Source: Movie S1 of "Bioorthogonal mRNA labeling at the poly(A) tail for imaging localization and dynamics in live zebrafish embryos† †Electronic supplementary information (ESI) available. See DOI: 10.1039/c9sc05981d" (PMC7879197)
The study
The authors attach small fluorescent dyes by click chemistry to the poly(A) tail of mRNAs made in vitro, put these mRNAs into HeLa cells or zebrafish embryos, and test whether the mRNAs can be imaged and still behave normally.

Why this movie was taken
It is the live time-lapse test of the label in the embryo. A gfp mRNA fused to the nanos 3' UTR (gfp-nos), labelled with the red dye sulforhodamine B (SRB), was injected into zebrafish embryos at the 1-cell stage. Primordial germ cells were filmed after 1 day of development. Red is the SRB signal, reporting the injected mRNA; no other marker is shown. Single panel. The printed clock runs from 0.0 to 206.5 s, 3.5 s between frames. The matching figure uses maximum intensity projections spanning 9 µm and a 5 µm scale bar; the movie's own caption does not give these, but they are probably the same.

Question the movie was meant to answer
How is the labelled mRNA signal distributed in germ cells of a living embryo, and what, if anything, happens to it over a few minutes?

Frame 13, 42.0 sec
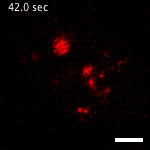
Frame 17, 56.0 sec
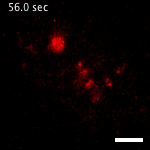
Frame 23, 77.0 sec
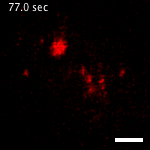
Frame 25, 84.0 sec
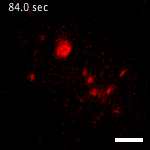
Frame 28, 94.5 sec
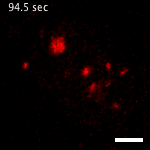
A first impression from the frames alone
A dim satellite appears to arc around the large body while drawing nearer. Seen: a faint focus recurs beside the large body in most sheets from 35 to 126 s and has no note of its own. Relative to the large body it shifts from the lower flank, past the outer side (about 56-70 s), to the upper flank (about 115-126 s). By rough sheet estimate its distance falls from about 6 to 3 µm (if the bar is 5 µm). Inference: it could be a granule captured or tethered by the large body, a small body carried in a local swirl, or a vesicle approaching a lysosome if the large body is one. It is close to noise in some frames, so one continuous identity is not certain.

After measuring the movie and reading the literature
A faint RNA spot passes a big one
In one live zebrafish germ cell, a faint spot of labelled RNA really does pass within about 3 µm of a large RNA body over 90 seconds, but ordinary wandering is enough to explain it and no capture is seen.

The movie shows SRB-labelled gfp-nos mRNA in a germ cell of a 1-day zebrafish embryo: one large stable body, an elongated chain and several small foci. The first reader saw a faint focus that seems to arc round the body while closing in.

The focus is real: 1 satellite in 1 cell, above threshold in 27 of 27 frames from 35 to 126 s. The same path rotated, shifted or reversed gives at most 5, and shuffled frames at most 16. Linking the brightest peak without a chosen path also beats all 2,000 shuffles. Its distance falls from 5.7 to about 3.3 µm and its bearing turns from lower left to upper left. Those descriptions hold. 'Arc' does not add anything, since a straight line fits as well.

The proposed meanings are not supported. I tested a shared upward drift of the two left-side foci. Both rise by similar amounts while the body and one right-hand focus barely rise, but none of the random-walk tests is significant: p = 0.13, 0.22, 0.44 and 0.16 jointly. Their steps are uncorrelated, and the second focus lies where the haze is weak, so a common rim is not established. Flow or swirl therefore stays untested as a cause.

Capture was tested with a simulated positive control. A focus rigidly attached to the body, with noise that reproduces the observed step size, would share more steps than the satellite does. With larger noise the control loses power. Two results favour a loose hold: the distance stays at 3.1-4.3 µm for 15 frames, and displacement relative to the body flattens over lags 4-8. But the gap never closes in projection, the focus does not brighten, and no merger follows. A random walk with these steps ends as close in 11% of trials. Part of the approach is the body's own leftward drift: with the body held still the end distance is 5.7 µm, so there is no net approach.

The most economical reading is a small RNA granule passing the body by chance. Identity, depth and cause are not shown; there is no marker, no 3D stack and no second movie.

The paper says that localization changes and plots distances between two other foci. It does not mention this focus; Figs 3 and 5 and the supplement passages do not show it. Mobile germ granules in these cells are already described in PMC2441585. What is left is one more example with an mRNA label, of low interest.

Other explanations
1. Directed drift along the left side (streaming or rim movement), about 12%. For: both left foci rise by similar net amounts over frames 17-37 (-3.7 and -3.9 µm) while the body rises 0.25 µm and one right-hand focus 0.26 µm over frames 19-37. Against: p = 0.13-0.44, joint 0.16; step correlations of the two foci 0.22 and 0.11; a lower-right focus moves left 1.39 µm, so motion is not confined to the left. The satellite starts near the haze edge, but the bright focus lies where haze is weak (0-2 grey levels at x 12-20), so a common rim or even a common cell is not shown.
2. Loose capture or tether by the large body, about 10%. For: 15-frame plateau at 3.1-4.3 µm and flattened relative displacement. Against: no shared steps (frames 23-37: 0.18, 0.05, ratio 1.16, outside the rigid control at 0.27 µm noise), no contact, no brightening. A short plateau near closest approach is also what a pass-by gives.
3. Vesicle nearing a lysosome, about 2%: no marker. Label of this kind overlaps Vasa granules at 10 hpf in the paper, not shown at 1 day.
4. Different foci at different depths stitched together, about 6% as the main cause. For: 9 µm projection; dim frames (18-20, 28, 33); a third faint focus in frames 16-24. Needs the 3D stacks.
5. Noise, repeated frames, bleaching or display: excluded as the whole cause.

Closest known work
Nearest: PMC2441585 (opened, passages): in zebrafish PGCs at about 11 hpf, granules not associated with microtubules flow with cytoplasm into protrusions while microtubule-associated ones stay near the nucleus. Same: small granules move while others stay, same cell type. Differs: protein marker, earlier stage, with microtubule label. Left as new: only one labelled-mRNA focus at 1 day, tracked past a large body; no new mechanism.
PMC6391022 (opened, passages): cytoplasmic flow in blebbing PGCs, colour scale to 0.4-0.7 µm/s; fast enough to carry this focus (net 0.06 µm/s), but flow is not shown here.
PMC8414583 (opened, passages): 3D tracking of granule speed in earlier embryos.
PMC7957325 (opened, passages): germ plasm becomes fragmented and perinuclear; no motion at this scale.
PMC13260924 (opened, passages): nanos3 RNA at granule periphery; no satellite motion found in the passages.
PMC12130248 (abstract only): kinesin-dependent transport and fusion at cleavage furrows.

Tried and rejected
My first lead, drift of granules along the cell rim, was dropped as the lead: its random-walk tests are non-significant and the bright focus lies in weak haze. Also corrected: a statement that about a third of the approach came from body drift; the end-point figures are those given above. A first track of the bright focus jumped to the right-hand chain, and a second script stopped on a lost point; redone with the search limited to the left. Rigid motion of satellite and bright focus: separation 3.4-7.2 µm, uncorrelated steps. In-plane whole-cell rotation: one right-hand focus stays still. Curved path: not preferred. Origin before frame 11: a smear in frame 10, not clearly the same object. Searches on chromatoid bodies, docking and perinuclear granule tracking gave nothing closer.

